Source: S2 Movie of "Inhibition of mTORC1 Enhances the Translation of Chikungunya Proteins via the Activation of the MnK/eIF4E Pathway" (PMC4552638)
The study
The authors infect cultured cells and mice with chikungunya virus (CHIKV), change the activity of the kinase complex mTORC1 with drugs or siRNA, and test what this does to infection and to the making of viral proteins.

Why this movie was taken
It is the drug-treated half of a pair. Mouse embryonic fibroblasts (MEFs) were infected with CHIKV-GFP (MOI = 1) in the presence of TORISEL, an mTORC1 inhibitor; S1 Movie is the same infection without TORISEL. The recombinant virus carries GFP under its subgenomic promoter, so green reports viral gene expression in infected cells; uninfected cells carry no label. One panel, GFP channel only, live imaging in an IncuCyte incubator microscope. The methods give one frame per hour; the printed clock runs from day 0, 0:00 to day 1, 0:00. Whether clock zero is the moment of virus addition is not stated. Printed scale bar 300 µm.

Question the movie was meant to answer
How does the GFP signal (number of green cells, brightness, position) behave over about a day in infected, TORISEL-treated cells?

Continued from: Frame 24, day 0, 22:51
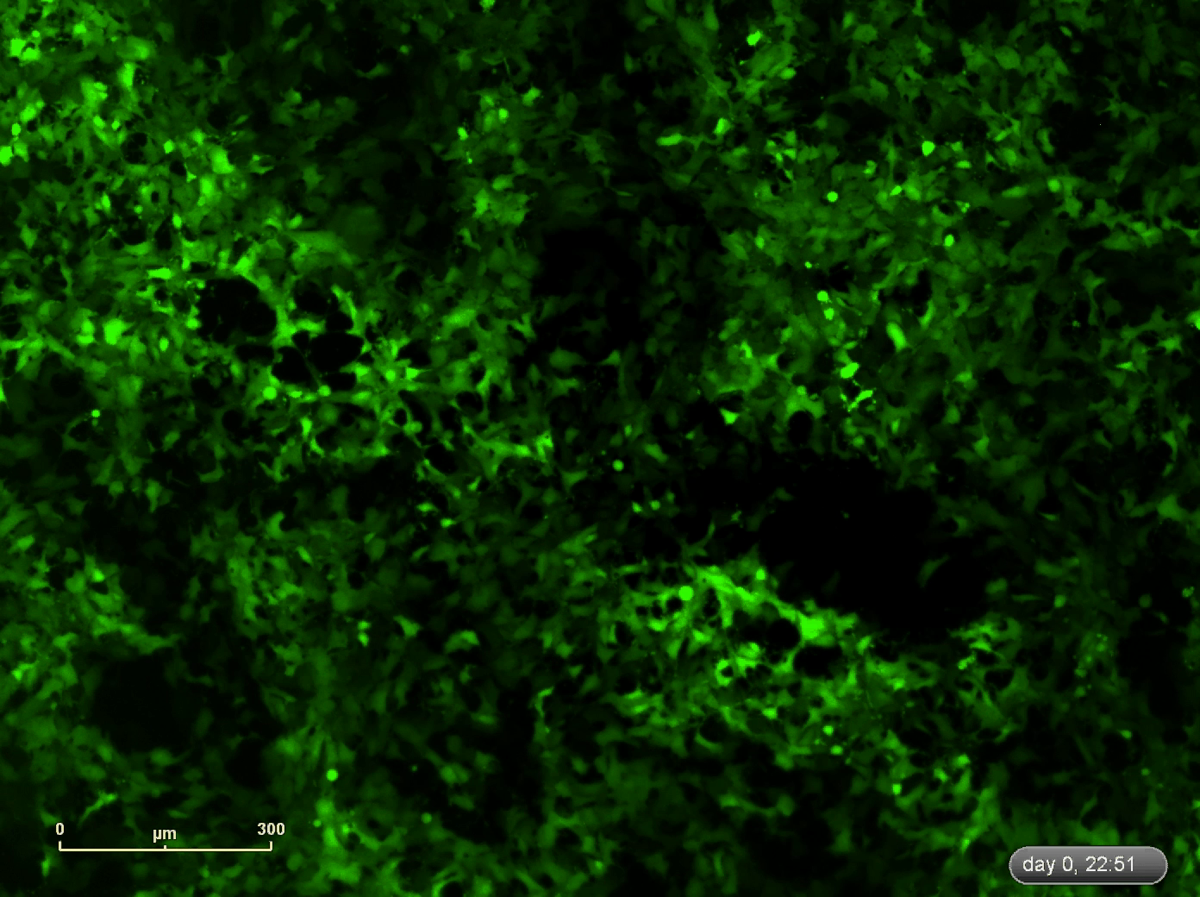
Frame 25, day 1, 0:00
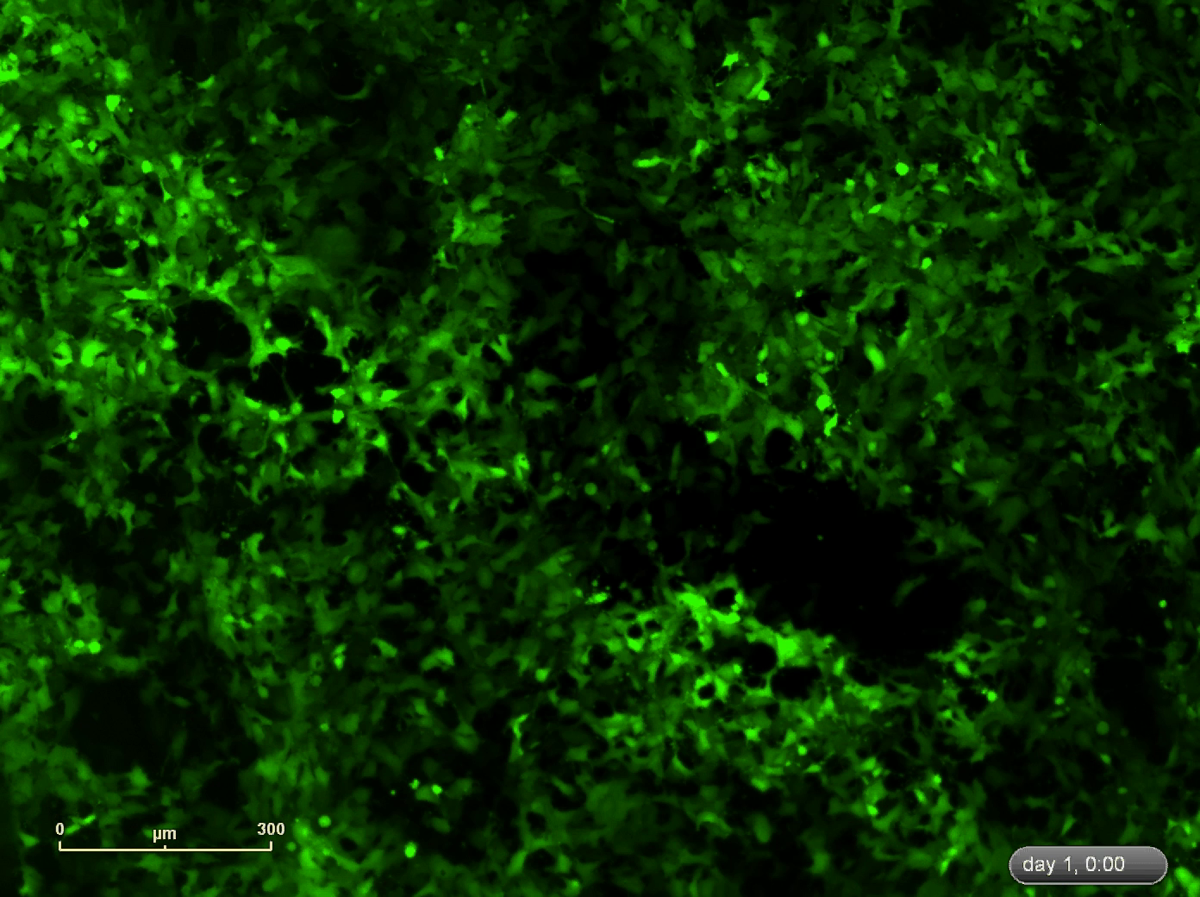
Chikungunya virus expression is still rising across the culture, though more slowly, while damage in the oldest foci continues. Over this last 69 minutes the overall GFP signal gained about 8%, mainly from dim cells brightening beneath the band, below the large patch and in the dark area beside it. The oldest area stayed flat, and new ground lit up at only about half the rate seen near 19 h, probably because fewer uninfected cells remain. Bright cells at one margin entered with a field shift, not through new infection. The empty area still did not fill, again favouring sparse fibroblasts there.

In the oldest area, a cell bridging the holes contracted into a compact bright body, leaving a thinner strand between nearly joined gaps. In the band, small round gaps became more distinct, and the long-lasting round cell is no longer evident, so it probably detached or ruptured and leaked its GFP. A round cell between foci dimmed, consistent with leakage, though defocus is possible.

Most infected cells remain spread. Viral expression became widespread with TORISEL present, whereas GFP covers only about 4% of the untreated field at the same clock time, against about 74% here. That favours stimulation by mTORC1 inhibition, with only one field per condition.

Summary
Chikungunya virus uses the fibroblast's ribosomes to make its replicase, copies its RNA, then drives GFP from its subgenomic promoter, so a cell lights up hours after entry. At 0:00 only two faint spots were present; both later brightened, so they were probably infected cells. By 6:51 dozens of GFP-positive cells formed groups, which by 9:51 had enlarged at their rims and begun to merge. From about 11 h, dim single cells appeared far from the foci, and several had GFP-positive neighbours by 15:51. Progeny virus acting nearby and through the medium probably explains this order, although late expression from the inoculum could contribute. By 20:51 foci were merging into a nearly continuous sheet, and GFP was still rising, more slowly, at the end.

Damage followed the same inside-to-outside order: small bright bodies and gaps appeared in the first foci by about 5-6 h, and from 9:51 the oldest infected cells contracted, rounded or fragmented. Most infected cells remained spread at the end, with TORISEL present.

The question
The movie answers the descriptive question clearly. GFP-positive area went from almost none (0:00) to about 2% of the field (6:51), 6% (9:51), 27% (15:51), 61% (20:51) and 74% (day 1, 0:00). Brightness first rose within the foci; the oldest area then reached a plateau at about 19 h, and the later rise came from newly expressing and still-dim cells. Position changed from foci to a near-continuous sheet, leaving one area between the round focus and the band almost empty.

Compared with S1 Movie, viral expression is earlier and far more widespread with TORISEL. Both fields begin with about two faint spots, but the untreated one reaches only about 0.2% at 6:51 and 4% at the end. This favours a proviral effect of mTORC1 inhibition. In human dermal fibroblasts, rapamycin and a related drug slightly increased CHIKV replication, whereas Torin 1, which blocks both mTOR complexes, reduced it (PMC6496153). One field per condition, few founder cells, no count of all cells and no readout of mTORC1 keep the conclusion provisional. The movies cannot separate more viral translation per cell from more infection or weaker host defence.

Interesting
1. Very few cells expressed GFP early, although random infection at MOI 1 predicts about 63% of cells infected. The untreated field starts just as sparsely, so the drug is not needed to explain it. Titres measured on one cell type need not predict productive infection in another (PMC6496153), or many infections may stay silent or slow. Neutralising antibody added after entry, with viral RNA staining, would separate first-round from later infection.

2. When GFP covered about 3% of the field, at 7:51 with TORISEL and 21:51 without, brightness within positive areas was nearly the same. The drug may therefore mainly advance or multiply infections rather than make each infected cell much brighter. This is tentative, because cell ages are mixed. Tracking each cell from its first GFP signal, with spread blocked, would test it.

3. Smooth-edged holes opened inside old foci, and bright cells thickened between two neighbouring ones without closing them. Infected cells may die and detach while neighbours retract or are pulled across. Untreated foci also form gaps and rounded cells, so this is not specific to the drug. Phase imaging with a death dye and a myosin inhibitor would test it.

4. The area between the round focus and the band stayed nearly empty beside infected cells. Sparse cells seem likelier than protection, such as by interferon, but only moderately so. A nuclear stain would show whether cells are there; if so, interferon-receptor blockade would test protection.

